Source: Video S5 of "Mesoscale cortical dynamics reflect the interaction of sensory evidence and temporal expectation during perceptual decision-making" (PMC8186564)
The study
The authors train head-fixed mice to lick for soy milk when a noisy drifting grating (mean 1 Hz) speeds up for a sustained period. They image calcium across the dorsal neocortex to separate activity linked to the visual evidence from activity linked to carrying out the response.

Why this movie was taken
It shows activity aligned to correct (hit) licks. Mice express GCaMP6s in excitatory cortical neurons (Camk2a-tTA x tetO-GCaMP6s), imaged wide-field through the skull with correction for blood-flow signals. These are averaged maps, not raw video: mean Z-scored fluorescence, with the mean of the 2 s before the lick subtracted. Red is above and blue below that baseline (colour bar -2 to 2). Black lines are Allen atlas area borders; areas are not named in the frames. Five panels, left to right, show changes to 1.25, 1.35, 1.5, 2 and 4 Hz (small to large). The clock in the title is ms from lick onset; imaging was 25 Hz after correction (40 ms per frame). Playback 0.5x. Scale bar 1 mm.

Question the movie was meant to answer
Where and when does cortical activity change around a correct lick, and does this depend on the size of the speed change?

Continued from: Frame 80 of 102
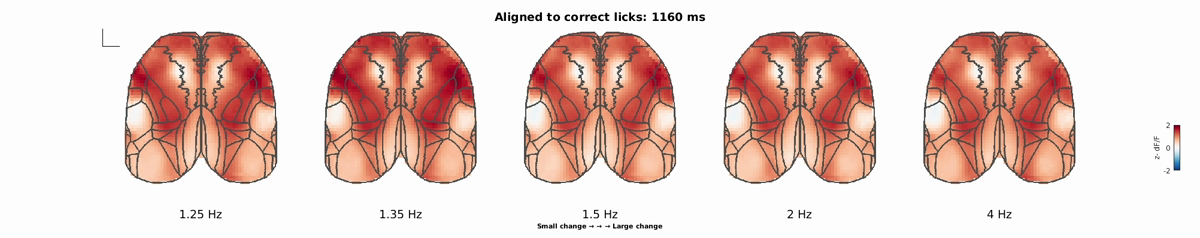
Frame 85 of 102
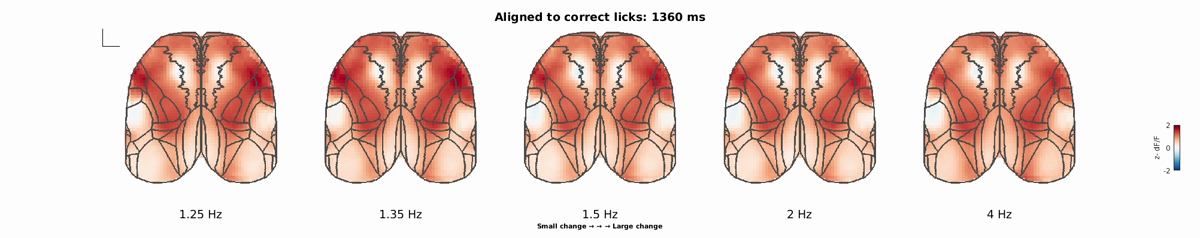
The cortex has now nearly inverted its pre-lick pattern: medial secondary motor cortex, which led the surge, has fallen well below the lateral orofacial territory that lagged it. At 1.35 Hz the midline frontal population fades step by step between 1,160 and 1,360 ms, and limb fields and the parietal border fall with it, while lateral sensorimotor cortex beside the face fields remains the strongest territory. This fits medial frontal neurons helping to launch the action, and lateral circuits following continued licking and swallowing through motor drive and mouth feedback. Lick rate is not shown, and clipping earlier prevents a clean comparison of decay rates.

Barrel cortex in one hemisphere stays near its quiet pre-lick level, but the whisker-motor strip keeps falling, and in the same hemisphere its core has crossed just below baseline at every change size. The strip began from a higher level than barrel cortex, so the two ends of this circuit reach rest at different times.

Primary visual cortex keeps falling at every change size but now lingers longest at 4 Hz, the reverse of its order around the lick. This could reflect a later end of the fast grating relative to the lick, because the mouse reacted sooner, or a rebound after it.

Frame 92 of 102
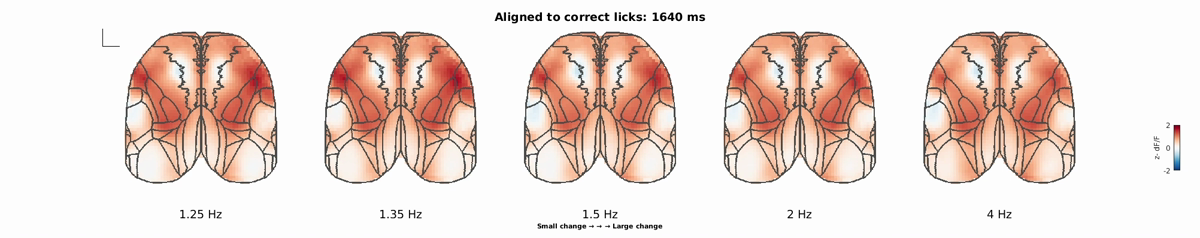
The whisker-motor border zone sinks further in the hemisphere where barrel cortex is low, and at 1.5 to 4 Hz its core now drops below even its quiet level early in the pre-lick window. At 1.35 Hz the zone reaches baseline and its core dips just under it between 1,360 and 1,640 ms, still within that quiet range. Decay of old calcium cannot by itself go below the resting level, so at the larger changes some of these excitatory neurons are probably firing less than while the mouse waited, perhaps with reduced whisking. Blood-flow correction remains an alternative, and the opposite hemisphere shows no such dip.

Primary visual cortex comes close to baseline after changes up to 2 Hz but stays clearly above it at 4 Hz, so the size of the speed change still leaves a visual trace after motor differences have largely faded. Medial secondary motor and limb fields keep fading. Orofacial territory eases too, falling faster at 4 Hz, where the parietal border now exceeds it. Elsewhere it remains the strongest territory, as expected if licking or swallowing is tapering rather than finished.

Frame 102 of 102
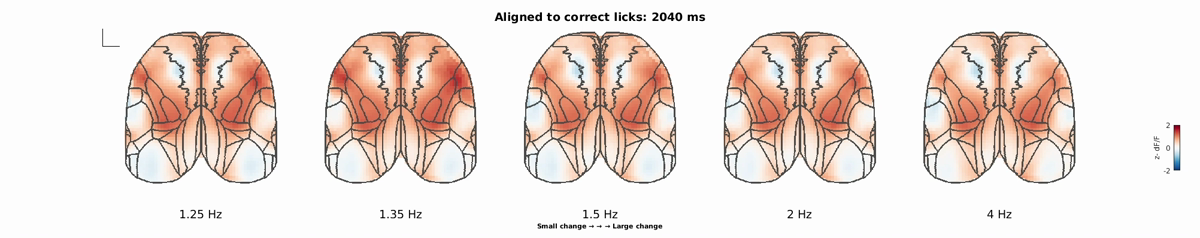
Visual cortex drops out of the action state, and hindlimb and trunk circuits outlast the mouth circuits. After changes up to 2 Hz, primary visual cortex reaches its quiet pre-lick level by 2,040 ms, with only its core slightly below zero, while at 4 Hz most of it is still a little above. The grating was on during the pre-lick baseline, and in this study it keeps visual cortex active in waiting mice, so losing it after the hit could by itself pull the signal down; reduced arousal could add to this.

Lateral orofacial territory fades steadily, as if licking and swallowing are tapering. At every change size but 1.35 Hz, hindlimb sensorimotor cortex and the parietal border now match or exceed the mouth field, whereas the forelimb focus has fallen below it in most conditions. Lingering posture could sustain the hindlimb and trunk fields. The whisker-motor border zone dips further in one hemisphere, most at 1.5 and 4 Hz, and is now below its quiet level nearly everywhere on that side.

Two seconds on, the cortex is still unsettled. Across the movie, a frontal-led, widespread surge keeps a similar motor pattern across change sizes, favouring action-related activity, while visual cortex alone shows a clear, inverted trace of speed.

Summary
The task requires dorsal cortex to turn noisy visual motion into a timed lick. GCaMP6s reports pooled excitatory activity, lagging spikes and outlasting them. From about −2,000 to −700 ms, cortex stays near or slightly below baseline, lowest in medial secondary motor cortex. That region then rises, crossing baseline near −520 ms, later at 4 Hz. Retrosplenial cortex follows within tens of milliseconds, parietal and limb areas climb from about −320 ms, and lateral orofacial motor cortex joins only in the last 200 ms. Long-range excitation, arousal and early mouth movement could all contribute.

After the lick, frontal activity reaches the top of the scale, and forelimb, hindlimb and mouth territory builds until roughly 400 to 600 ms, while retrosplenial and barrel cortex level off. The saturated frontal territory shrinks from about 400 ms at the larger changes and by 760 ms at 1.35 Hz. Orofacial territory then persists, probably with continued licking, but by 2,040 ms hindlimb and parietal fields match or exceed it except at 1.35 Hz. Visual cortex returns to about its quiet pre-lick level, last at 4 Hz, and the whisker-motor border zone ends below its own in one hemisphere.

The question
The movie answers where and when clearly. Activity begins in medial secondary motor cortex about half a second before the lick (frames 40 to 49), spreads across dorsal cortex by frame 50, peaks in frontal, limb and mouth areas after it (frames 54 to 66), then fades unevenly (frames 69 to 102). In motor areas the pattern is similar at every change size, favouring a shared action state: 4 Hz starts later and rises more steeply, and 1.35 Hz persists longest. Primary visual cortex does depend on size, but inversely: its post-lick peak falls steadily from about 1.4 at 1.25 Hz to 1.0 at 4 Hz. Lick alignment blurs evidence signals, clipping hides frontal peaks, and no variability is shown.

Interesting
1. At 4 Hz a patch in the middle of primary visual cortex lags its surroundings from before the lick until about 1,100 ms (frames 49 to 76), then visual activity lingers longest there (frames 85 to 102). The study's maps of brief speed fluctuations show fast samples lowering a patch in this part of visual cortex while raising frontal activity, so evidence may change sign between them. Confidence: high for the pattern, moderate for the cause. Test: show the same gratings to untrained, non-licking mice.

2. Frontal activity spreads from medial to lateral. Published coordinates would put the anterior lateral motor area on the flank of the early focus, about 80 ms behind its core, and tongue-jaw motor cortex later still. Medial neurons may release the action. Confidence: high for the order, low for causality. Test: silence each area briefly at set times after the speed change.

3. Barrel cortex stays weak and the whisker-motor border falls below its quiet level late, mainly in one hemisphere (frames 92 to 102). Whisker circuits may disengage during licking. Confidence: moderate for the pattern, low for the cause. Test: film whiskers, record spikes, and image GFP-only controls.

4. The forelimb focus is stronger in one hemisphere early after the lick (frames 54 to 61) and in the other by frame 85, so a fixed imaging difference cannot explain it. One-sided paw or postural movement could. Confidence: moderate. Test: track both paws, then regress movement from the calcium signal.

